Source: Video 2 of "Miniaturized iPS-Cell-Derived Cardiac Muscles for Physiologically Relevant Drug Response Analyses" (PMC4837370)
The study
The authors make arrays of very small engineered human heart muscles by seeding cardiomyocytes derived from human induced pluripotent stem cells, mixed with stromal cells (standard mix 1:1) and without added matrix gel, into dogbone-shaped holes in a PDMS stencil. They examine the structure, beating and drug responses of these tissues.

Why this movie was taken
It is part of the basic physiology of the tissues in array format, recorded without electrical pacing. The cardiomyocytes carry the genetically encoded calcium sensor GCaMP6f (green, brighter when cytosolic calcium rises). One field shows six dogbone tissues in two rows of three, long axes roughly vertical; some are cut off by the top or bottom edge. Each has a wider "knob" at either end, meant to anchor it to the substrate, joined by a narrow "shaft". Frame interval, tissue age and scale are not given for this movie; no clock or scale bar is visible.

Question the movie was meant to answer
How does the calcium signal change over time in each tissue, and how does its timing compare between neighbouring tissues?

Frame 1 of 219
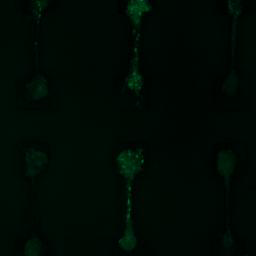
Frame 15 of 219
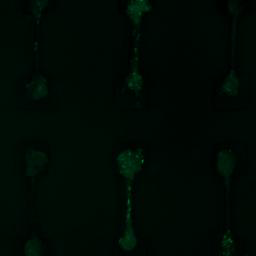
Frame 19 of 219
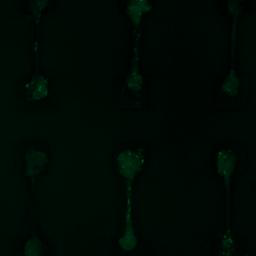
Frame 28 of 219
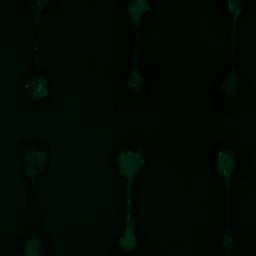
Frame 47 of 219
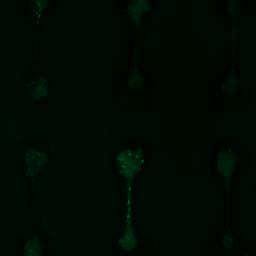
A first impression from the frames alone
Lower knob seems to follow or drop upper beats according to its recovery time, a Wenckebach-like pattern. Seen: the upper knob rises near 25, 52, 98, 138, 170 and 210, and the lower knob near 5, 58, 106 and 175. Sorting each upper beat by the time since the last lower beat separates the outcomes. At about 20, 32 and 35 frames no lower beat follows (the last is cut off by the movie end); at 40, 47 and 64 frames one follows after about 8, 6 and 5 frames. The lag lengthens from 6 to 8 before a dropped beat and is 5 after the pause, and the 69-frame pause is shorter than two 48-frame cycles. Established knowledge: recovery-dependent delay, a dropped beat and a pause shorter than two cycles are features of Wenckebach block. Inference: the shaft or its junction with the lower knob behaves like an AV-node-type bottleneck. Two independent pacemakers are less economical, but only six beats are available and each lag is uncertain by about one frame.

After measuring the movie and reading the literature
One heart-tissue end follows only some beats
In one tiny lab-grown human heart muscle the lower end lit up shortly after four of seven upper-end beats and skipped two (one could not be judged), as if beats pass only after a rest, but ten seconds of film cannot rule out coincidence.

What would settle this, cutting the shaft, pacing the upper knob or voltage imaging, cannot be done on this film, and the available tests of direction and shaft conduction gave no support. What follows concerns one tissue and ten seconds.

A dogbone micro-heart muscle is meant to beat as one piece. In this field 2 of 6 do: the middle tissues' knobs rise within about one frame of each other and their shafts light too. In 4 of 6 the knobs are not locked. The upper-right tissue is the suggestive one.

The reader's beat list is right. Of five upper beats with measurable recovery, the two arriving 20 and 32 frames after the last lower beat are not followed; the three at 39, 47 and 64 are, after 8.6, 6.4 and 5.0 frames. The last beat is undecided because the film ends inside the possible lag. An earlier beat, estimated from the opening decay, adds a lag of about 10 just before a drop, which fits.

The reasoning is weaker than it looks. Separation by recovery is nearly automatic for a slow lower knob: independent clocks show it in 83-100% of clustered runs. The pause-length argument fails because the upper cycle varies from 27 to 46 frames. The real evidence is clustering: 4 of 4 lower beats (3 measured) fall 5-10 frames after an upper beat. Chance for this tissue is 0.07-0.22%, but 1.0% with measured lags only, and 0.8-7.8% after searching the four unlocked tissues. Knobs in different tissues, with no bridge, pass the same test in 1 to 2 of 96 pairs, and only 1 of 8 within-tissue pairs does. Two unconnected knobs even share interval patterns at r = 0.97.

I keep weak coupling at about 55%, recovery-gated transmission at about 28%, and independent pacemakers at about 45%. A stromal or thin shaft is a guess; Supporting Fig. 2A-C shows such a gap only in a knobless canal. An AV-node-like bottleneck is not shown.

In Video 1, 87 of 87 beats in 8 of 8 sampled tissues are shared by both knobs, so the pattern does not repeat there.

The paper does not report it. Fig. 3C,D plots only the two locked tissues, to show independence between tissues. The nearest paper opened, PMC6610482, shows delay and 2:1 block at an isthmus in paced iPSC monolayers; what would be new is unpaced dropping within one micro-heart muscle. Longer originals at 100 frames/s, if the authors have them, are the cheapest next test.

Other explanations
1. Independent pacemakers, chance alignment (about 45%).
 For: knobs are not locked in 4 of 6 tissues; upper-left knobs drift steadily, lag 18.5 to 25.5 frames over 5 beats. Unconnected pairs pass the full test in 1-2 of 96 cases. Upper-right and lower-right upper knobs, in separate tissues, share interval patterns at r = 0.97, n = 5. Video 1 offers no second case.
 Against: the low single-tissue chance rates above.

2. Mutual weak coupling of two oscillators, phase resetting rather than conducted beats (about 27%, within the 55%).
 For: of six upper intervals (one estimated), the two after dropped beats, 26.9 and 32.6, are among the shortest three. Against: one interval containing a lower beat, about 30.2, lies between them, so they are not the two shortest, and the pattern was noticed afterwards.

3. Fixed block without recovery dependence: less likely, since lags span 5.0-8.6 frames, but only 3 are measured.

4. Mechanical triggering: not testable in calcium-only data.

5. Compression artefact: rejected for knob beats; it could hide weak shaft signal (16-pixel blocks, visible quantisation change near frame 50).

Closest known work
Nearest opened: PMC6610482, hiPSC atrial-like monolayers with a narrow isthmus. Same: human iPSC tissue, narrow-to-wide geometry, delay and 2:1 block. Differs: 2D, paced at 5-7 Hz, conduction intact at spontaneous rate. Left as new, if real: unpaced, beat-by-beat dropping at about 0.6 Hz inside one micro-heart muscle.

PMC3123623 (opened): cardiomyocytes joined by fibroblasts, delays up to 11 ms, synchrony lost and regained. Same: weak bridge, intermittent locking. Differs: single-cell chains, delays 20-40 times shorter, no recovery sorting in passages read.

PMC517946 (opened): rat myocytes joined through a microchannel synchronise; no dropped-beat pattern in passages read.

PMC10932571 (opened): later micro-heart-muscle conduction velocity; no knob-to-knob block in passages returned.

PMC10480244 (opened): myofibroblasts with hiPSC-CM; nothing comparable in passages returned.

Seen only as search openings: PMC4935945, PMC10154624, PMC7113375 (Wenckebach, AV delay and conduction-slowing background).

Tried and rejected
- Shaft as a conduction trace: no signal by mid-shaft in this tissue.
- Direction inside the lower knob: no consistent order.
- Subthreshold lower-knob response after dropped beats: none clear.
- Lower-left tissue as a second example: fails the test; its lags from lower to upper are 31, 5.6, 0.9, 10.2.
- Other unlocked pairs: 7 of 8 ordered pairs fail.
- My earlier statement that the two intervals after dropped beats are the shortest two was wrong: about 30.2 lies between them.
- Pause shorter than two cycles: uninformative, since the upper cycle varies from 27 to 46 frames.

